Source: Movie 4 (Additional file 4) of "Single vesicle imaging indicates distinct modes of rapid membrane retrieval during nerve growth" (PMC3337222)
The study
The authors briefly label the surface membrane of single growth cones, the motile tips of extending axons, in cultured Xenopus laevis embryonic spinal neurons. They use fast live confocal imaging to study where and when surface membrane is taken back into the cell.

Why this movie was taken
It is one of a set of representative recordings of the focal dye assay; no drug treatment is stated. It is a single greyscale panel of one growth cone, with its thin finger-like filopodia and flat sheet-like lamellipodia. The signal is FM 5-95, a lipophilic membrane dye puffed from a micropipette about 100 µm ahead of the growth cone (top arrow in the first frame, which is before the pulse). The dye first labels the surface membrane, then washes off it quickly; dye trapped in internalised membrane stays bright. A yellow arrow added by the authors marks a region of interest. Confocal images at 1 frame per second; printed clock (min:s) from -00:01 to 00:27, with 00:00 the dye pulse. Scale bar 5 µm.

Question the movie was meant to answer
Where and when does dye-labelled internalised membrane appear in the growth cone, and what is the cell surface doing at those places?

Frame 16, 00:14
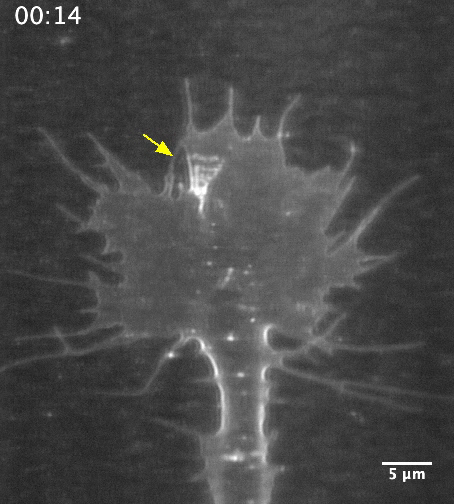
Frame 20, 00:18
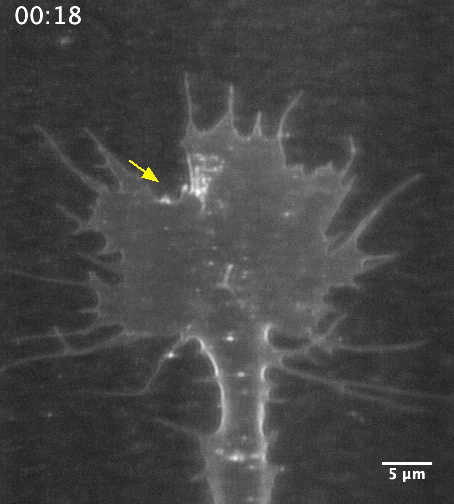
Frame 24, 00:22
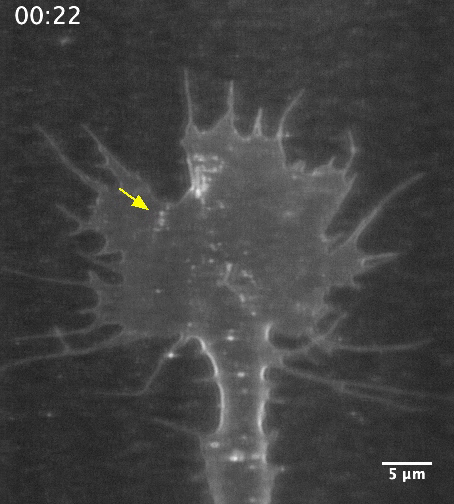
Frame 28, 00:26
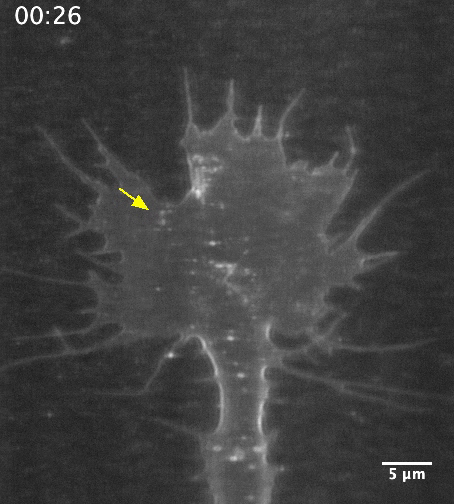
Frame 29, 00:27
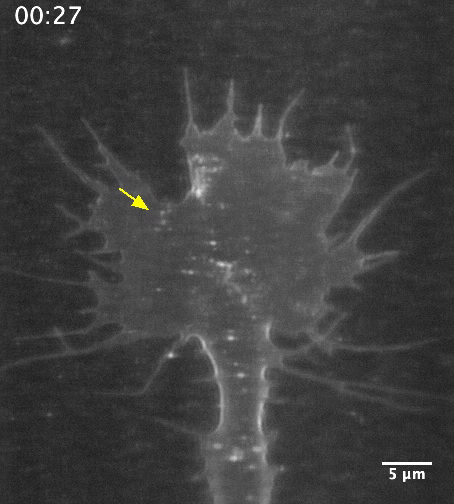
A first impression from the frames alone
Puncta remain where the toppled filopodium touched the lamellipodium after the rest of the streak is gone. No comparable puncta lie at this site at 00:20. After the streak appears at 00:21 its tail fades by the next frame, but a few puncta stay fixed to 00:27 with only modest dimming. The simplest interesting reading is uptake triggered by contact between two parts of the same cell surface (inference). The membrane could enter from the lamellipodium, the filopodium or both. Beads of filopodial membrane stuck on the surface would look the same, and a large part of the surface dye has not washed off.

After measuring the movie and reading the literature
Bright dots remain after a filopodium topples inward
In one growth cone, a loose finger-like filopodium falls back onto the cell, a line of dye briefly appears and a few bright dots stay behind; the authors already reported this event as membrane uptake triggered by self-contact, although this movie alone cannot show that the dots are inside the cell.

What could not be tested comes first. This movie has one dye, one focal plane, one such event and six seconds of follow-up. There is no quencher, no separate label for the two membranes and no imposed contact. The one available test of internalisation, whether the puncta outlast the surface dye, came out against it.

In this growth cone a filopodium that has lost its grip on the dish stands at the edge as a bright blob, then topples inward. Between 00:20 and 00:21 the blob nearly disappears and a streak about 4.5 µm long appears on the lamellipodium. The outer half is almost gone two seconds later. Along the half nearest the margin two clear puncta and two or three weaker ones remain to the last frame. The reader's observation holds, with two corrections: one weak punctum was there from 00:16, and the new puncta lose about 4-7% per second against 1-2% for the surface. That dimming is fast but not unique: 4 of 15 other puncta dim as fast as the slowest of the three new ones.

Reference regions stay put and look alike across the critical frame, so this is not a splice or whole-field focus jump. No comparable cluster appeared elsewhere in the lamellipodium in frames 10-29, though isolated puncta appeared toward the centre in the same frame.

Membrane uptake at the contact is the likeliest reading, at about 0.55. Two of two dye movies with related contacts show puncta, but my window measurements there do not show a clean step or persistence. One cytochalasin D movie shows a contact without puncta, a weak match. The serious rival, about 0.3, is filopodial membrane left as open beads. Rapid vesicle unloading, which the paper shows, bleaching or a small local depth change could also explain the dimming. Cause, internalisation and which membrane enters remain inferred.

The finding is the source paper's own. Figure 4A shows this event with arrowheads on these puncta, and the movie legend names 00:21 to 00:27. The paper reports the mode in 55% of growth cones, plots the actin dependence of self-contact retrieval and gives the mode's frequency. The nearest other paper I opened describes ruffle collisions forming macropinosomes in macrophages.

What is left is descriptive: for this one event I found no surface test in the paper, and the puncta cover half of the contact rather than its whole length. That calls for a control, not a new claim.

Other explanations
1. Beads or folds of filopodial membrane still open to the surface and draining: about 0.3. For: puncta lie on the filopodium's own line, dim faster than surface, no rearward transport. Against: still discrete and small after the tail has gone; related contacts and dextran co-labelling elsewhere. Not excluded, and not separable here.
2. Uptake not triggered by contact (margin collapse, or vesicles carried down inside the filopodium): about 0.1. For: isolated puncta appear elsewhere in the same frame. Against: the dense line coincides with the streak.
3. Focus shift, splice, compression or pre-existing puncta: about 0.05 for P1 and P2 (noise level in frame 22, stable references). Purely local depth change is not excluded. True for one minor punctum, present from frame 18.

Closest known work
PMC3337222 (source, opened): same movie, puncta and interpretation, plus counts and an actin inhibitor. Left as new: only descriptive detail (puncta on half of the streak, one pre-existing punctum, dimming faster than the surface).
PMC8355319 (passages opened): macrophage macropinosomes, about 88% formed when ruffle edges collided with nearby membrane. Same: self-contact giving uptake. Differs: ruffles and macropinosomes, no toppled filopodium.
PMC4256407 (search abstract only): filopodia and endocytosis in fly myoblast fusion, between different cells.
Other hits in checks were not closer on title and abstract.

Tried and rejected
Splice, drift or whole-field focus jump: rejected. Noise or compression for the main puncta: rejected (6 s persistence, about 12x noise or more). Retention against surface washout: came out against internalisation. First control-puncta decay had duplicate and jumping tracks; the cleaned set shows the contact puncta are not clearly abnormal. Lack of rearward flow: not decisive over 6 s. Movie 6 window series rises 26 to 50 at 00:07 and returns near its edge-contaminated baseline, so it does not itself show persistence. Movie 10 contact zone: DoG 10-15 throughout, noisy, a weak negative. Movie 8 counts in a fixed window, 4-10 per frame, show no clear step at contact; that repeat rests on viewing the frames and Figure 6A. An axon-shaft control missed its target.

